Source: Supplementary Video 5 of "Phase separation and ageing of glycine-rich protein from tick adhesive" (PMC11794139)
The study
The authors chemically synthesise tick-GRP77, the mature form of a salivary glycine-rich protein of the hard tick Ixodes scapularis, and study in vitro the droplets (condensates) it forms in salty solutions and their material properties. No cells are present.

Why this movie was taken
It is part of a fluorescence recovery after photobleaching (FRAP) test on droplets of different ages. This one is a fresh sample, 0.5 h after preparation: 125 µM tick-GRP77 in 1 M Na2HPO4, pH 7.4, with 5 mol% of the protein carrying the dye Oregon Green 488. The signal, displayed in red, reports the labelled protein. Single panel, Leica SP8 microscope, 63x water objective. According to the methods, a region of about 1.5 by 0.5 µm inside a droplet about 5 µm wide is bleached with full laser power for 2 s, then imaged about every 5 s for about 6 min. The printed clock runs from 0.0 to 412 s; the paper does not say which frame is the bleach. Scale bar 2 µm.

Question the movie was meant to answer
How does fluorescence in the bleached region behave over time, compared with the rest of the droplet?

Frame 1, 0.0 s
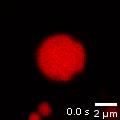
Tick-GRP77 has separated from the salty buffer into a protein-rich condensed phase, and this roughly 4 µm droplet is one body of it. High phosphate probably drives this by salting out, making protein-protein contacts more favourable than contacts with water, as phosphate does for spider silk proteins (PMC10311596). In those proteins, tyrosine and arginine act as weak, reversible "stickers" joined by flexible spacers; I assume similar contacts here. The labelled 5% of molecules serve as tracers, bright inside the droplets and almost undetectable in the surrounding dilute phase.

The experiment will destroy the dye in a small internal region without removing the protein. Any return of signal would then require intact labelled molecules to move in, mostly from the rest of the droplet, so its speed and extent report how quickly contacts break and re-form. A lasting dark patch would indicate an arrested network.

The droplet now appears unbleached: the labelled protein fills it nearly evenly, with no dark patch and no core or shell. Its nearly round outline suggests that surface tension shaped it while it could flow, though two shallow dents flanking a bulge on one side could reflect incomplete fusion with a smaller droplet, or a neighbour. Two small droplets lie against each other nearby, apparently unmerged. Roundness alone cannot show whether the molecules inside are still mobile.

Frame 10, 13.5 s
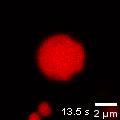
The droplet has not visibly changed in 13.5 s: labelled tick-GRP77 still fills it evenly and no bleached patch has appeared. Its brightness does not fall, and the centre even rises by about 4%, probably a small focus or display drift. This is the pre-bleach baseline, and it shows that routine imaging destroys little dye, so a later local loss could be assigned to the bleach pulse. A steady signal does not mean still molecules, because labelled proteins swapping places inside the droplet would leave the picture unchanged.

The outline also holds its shape, with both dents and the bulge between them in place. The same protein can be much more fluid: in the paper's Supplementary Video 2, two droplets of similar size formed by evaporation in PBS fuse and become nearly round within about 8 s. The persistence of dents here therefore hints at a more viscous or partly elastic interior in strong phosphate, although contact with the glass or an out-of-focus neighbour could also maintain them. The two small droplets likewise remain distinct.

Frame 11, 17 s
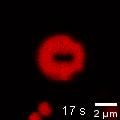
Between 13.5 and 17 s the laser pulse destroyed about 90% of the dye signal in the middle of a central bar. The bar measures about 1.9 by 0.8 µm at half depth, somewhat larger than the intended region, probably because the focused beam and the optics spread it. The protein is presumably still there: the droplet has not collapsed, and its outline and dents are unchanged.

The bleached molecules have barely mixed with their neighbours. The pulse lasts about 2 s, and molecules moving freely through a strip this thin would have blurred it or spread the loss through the droplet. The bar instead keeps its rectangular shape, with edges softened little beyond what optics and pixel size would produce. This suggests diffusion slower than roughly 0.01 µm²/s, probably because each chain is held by many contacts, but one frame cannot separate slow exchange from arrest.

The surrounding protein has also lost signal, by nearly 20% just outside the bar and about 5% farther than 0.7 µm from it, more than the roughly 1% flicker. The small droplets lose nothing, so the pulse did this: stray bleaching around the beam is likely, with limited exchange possible. Altogether about a fifth of the droplet's visible dye signal is gone, which sets a ceiling on recovery from within.

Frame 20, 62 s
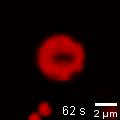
Intact labelled tick-GRP77 is moving into the bleached bar from the surrounding condensate, so this fresh droplet is slow but not fully arrested, the distinction the first post-bleach frame could not make. The bar brightens gradually from nearly black, regaining by eye about a quarter of its lost signal in 45 s. Its sharp rectangle softens into a blurred lens, as expected if bleached and intact chains trade places across its borders. Dye recovering by itself would brighten the bar without blurring its edges, so it is unlikely to be the whole explanation.

For a strip this narrow, such recovery implies diffusion of very roughly 0.001 µm²/s, within the earlier upper limit. Probably each chain advances only when several sticker contacts happen to release, then rebinds nearby. The droplet's outline and dents persist, so molecules exchange without visible flow or reshaping. Whether some chains are permanently trapped remains open, because recovery is still incomplete.

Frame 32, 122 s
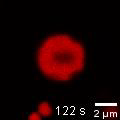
Labelled tick-GRP77 keeps exchanging with the bleached chains, but the bleached bar refills more slowly than before. Its centre has regained about 35% of its lost signal by 122 s, or 40% relative to the slightly dimming surroundings, against about a quarter at 62 s. The bar also grows shallower and a little wider across its short axis, from about 1.1 to 1.2 µm, and its borders are now diffuse. This supports the earlier reading that bleached chains wander outward as intact ones move in.

The slowing does not by itself show that some chains are trapped. Once the borders blur, the concentration gradient flattens and each molecule must travel farther, so simple diffusion of a little under 0.001 µm²/s would give a similar curve. A bound fraction would show itself in two ways: the signal would level off while the bar was still dark, and the bar would stop widening, because trapped bleached chains keep their original pattern.

The dents and the two small droplets persist, so chains are changing places over a few tenths of a micrometre while the droplet as a whole does not visibly relax.

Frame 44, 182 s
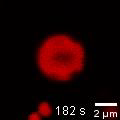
Intact labelled tick-GRP77 is still replacing bleached chains in the middle of the droplet, at a falling rate. The centre has regained about 41% of its lost signal, or 48% relative to the surroundings. It gained about 7 points in this minute against 13 in the one before, small but clearly above the flicker. The bar is now a shallow, diffuse oval with no sharp corners.

The slowdown in brightness still needs no trapped fraction, because one diffusion coefficient near 0.0007 to 0.0008 µm²/s gives a similar curve so far. The shape fits less well. The oval's short axis is about 1.2 µm, hardly wider than a minute ago, whereas a single coefficient would predict 1.3 to 1.4 µm. That could be a first sign that some bleached chains stay where they were, though the difference is still small.

Even complete mixing would stop well short of the starting brightness, at roughly 80% of it, because the pulse removed about a fifth of the droplet's visible signal and the dilute phase has little to supply. The dents and the separate small droplets persist, so exchange again proceeds without visible reshaping.

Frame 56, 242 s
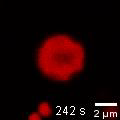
Labelled tick-GRP77 continues to mix with the bleached chains. The centre of the bleached zone gains about 6 points over this minute, reaching 47% of its lost signal, or 55% relative to its surroundings.

Part of the lower contrast comes from the surrounding condensate, which keeps dimming slowly. That dimming is mostly exchange rather than imaging loss: the droplet's total signal has stayed within about 2% since the pulse, and the small unbleached droplets nearby have not dimmed. Intact chains leaving the surroundings for the bar, with bleached chains taking their place, would do exactly this.

The bleached zone gets shallower but no longer widens, its short axis staying at about 1.2 µm. Simple diffusion with one coefficient that fits the brightness would have spread it to about 1.5 µm by now. A mobile majority that disperses, leaving behind a minority of much slower or trapped chains in the original pattern, would explain filling without widening. The brightness curve alone, still rising, could not show this.

The dents remain and the small droplets have not merged, so chains still exchange without visible relaxation of the whole droplet.

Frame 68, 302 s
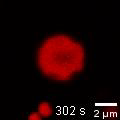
Labelled tick-GRP77 goes on trading places with bleached chains, more slowly again. The centre of the bleached zone gains about 4 to 5 points over this minute, small but above the flicker, and reaches about 52% of its lost signal, or 61% relative to the surrounding condensate. Exchange has not stopped.

The rising brightness is still within a few points of what one slow diffusion coefficient, about 0.0006 µm²/s, would give. The zone's shape is not. It remains an elongated oval at the same place, its short axis still about 1.2 to 1.3 µm, where that coefficient would now predict about 1.5 to 1.6 µm. A mixed population fits both: most chains diffusing near 0.001 µm²/s and perhaps a fifth hardly moving on this timescale. Exchange above and below the imaged plane could add to the filling, but it should not keep the zone narrow.

The droplet's dents and the unmerged small neighbours persist, so there is still no visible flow or reshaping.

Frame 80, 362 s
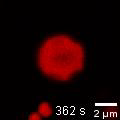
Labelled tick-GRP77 is probably still replacing bleached chains, but slowly: the centre of the bleached zone gains only about 2 points over this minute, close to the flicker. It stands at about 54% of its lost signal, or 64% relative to the surrounding condensate.

The zone's shape adds a clue about trapping. Chains locked in a rigid network would leave a faint copy of the early bar, blurred by the optics, whereas fully mobile chains would have spread the darkness across much of the droplet. What remains is in between: a shallow oval whose borders are softer than at first, but which is still elongated and about 1.2 µm across its short axis, no wider than at 182 s. A single slow coefficient would have widened it to 1.6 µm or more. That argues for a minority of trapped or very slow chains, roughly a fifth, and against a large immobile pool.

At roughly 0.001 µm²/s, even a mobile chain would need about 15 to 20 minutes to cross the droplet's 2 µm radius, so some incomplete mixing is expected anyway. The dents and the separate small droplets persist, again without visible flow.

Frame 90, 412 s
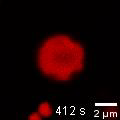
Labelled tick-GRP77 shows no exchange over these last 50 s that rises above flicker. The bleached zone remains a shallow, diffuse oval, its centre at about 55% of its lost signal, or about 66% relative to the surrounding condensate. Complete mixing would have given nearly 80% of the lost signal, so roughly 70% of the possible recovery has happened.

Over about 395 s, then, intact chains refilled the bar substantially but incompletely, quickly at first and ever more slowly, with a characteristic time of nearly 2 minutes. The chains came from within the droplet: the condensate beyond the bar dimmed by about 10% after the pulse while the droplet's total signal fell only about 2% and the small unbleached droplets did not dim. The oval has stayed about 1.2 µm across since about 182 s, where one diffusion coefficient would have spread it to 1.6 µm or more. Most chains moving near 0.001 µm²/s, with about a fifth trapped or far slower, fits both depth and width, although blur and motion outside the plane make that share approximate.

The dents and unmerged neighbours persist, so this fresh condensate probably behaves as a very viscous or viscoelastic material: chains exchange locally while the whole barely relaxes.

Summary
Tick-GRP77 forms a protein-rich condensed phase in salty phosphate buffer, probably because salt favours protein-protein contacts over contacts with water. The labelled chains fill a roughly 4 µm droplet evenly at 0 s, with no loss by 13.5 s. Between 13.5 and 17 s, the laser destroys the dye in a central bar of about 1.9 by 0.8 µm at half depth, presumably leaving the protein in place. About a fifth of the droplet's visible signal goes with it.

Intact chains then enter from the surrounding condensate as bleached chains move outward. The bar's centre regains about 21% of its lost signal by 62 s, 35% by 122 s, 41% by 182 s, 52% by 302 s and 55% by 412 s (relative to the rest of the droplet, 23, 40, 48, 61 and 66%). The rectangle becomes a diffuse oval that widens across its short axis to about 1.2 µm by 182 s and then no further. This fits most chains diffusing near 0.001 µm²/s, probably because each must release several weak contacts before moving, plus about a fifth that hardly move in six minutes. The droplet's dents and the unmerged small neighbours persist, so local exchange occurs without visible relaxation of the whole.

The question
Labelled tick-GRP77 returns to the bleached region gradually and incompletely: the region is nearly black at 17 s and still darker than its surroundings at 302 and 412 s. The gain slows from about 20 points in the first 45 s to within flicker over the last 50 s. The rest of the droplet stays brighter throughout but dims by about 10% after the pulse, while the droplet's total falls only about 2% and its unbleached neighbours do not dim. The bar's gain is therefore paid for by its surroundings.

The movie clearly shows slow, partial recovery by internal exchange, reaching about 70% of what complete mixing would allow. It only partly answers how complete recovery would finally be, because 412 s cannot separate trapped chains from very slow ones. One droplet cannot reveal an age effect, but the paper's Supplementary Video 6 of an 18-hour-old sample makes the comparison: its bleached hole regains only about 10% of its lost signal in more than 6 min. That also shows that the dye recovering by itself contributes little.

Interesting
1. The bleached zone fills in but stops widening after about 182 s. One diffusion coefficient predicts a zone 1.6 µm or more across by the end, against about 1.2 µm seen, so chains probably differ in mobility and some may be trapped. Confidence is moderate for mixed mobility, low for the exact share. Longer recordings with several bleach sizes, fitted to a 3D model, or single-molecule tracking, would test it.

2. The droplet keeps two dents for 412 s, whereas two droplets of similar size in PBS (Supplementary Video 2) fuse and become nearly round within about 8 s. Strong phosphate or the first half hour may have made this material much stiffer, but glass contact or an out-of-focus neighbour could hold the dents. Any sharpening of the dents is too small to claim. Confidence is high that they persist, low about the cause. Tweezer-driven fusion in phosphate, or imaging on non-stick surfaces in 3D, would test it.

3. The pulse dims the droplet about 5% even farther than 0.7 µm from the bar, while the small neighbours lose nothing. Stray bleaching by the light cone above and below the focus is likely, but a fast-moving minority of chains that passed through the beam is possible. Confidence is high in the dimming, low in its cause. Z-stacks just after bleaching, and shorter pulses, would test it.

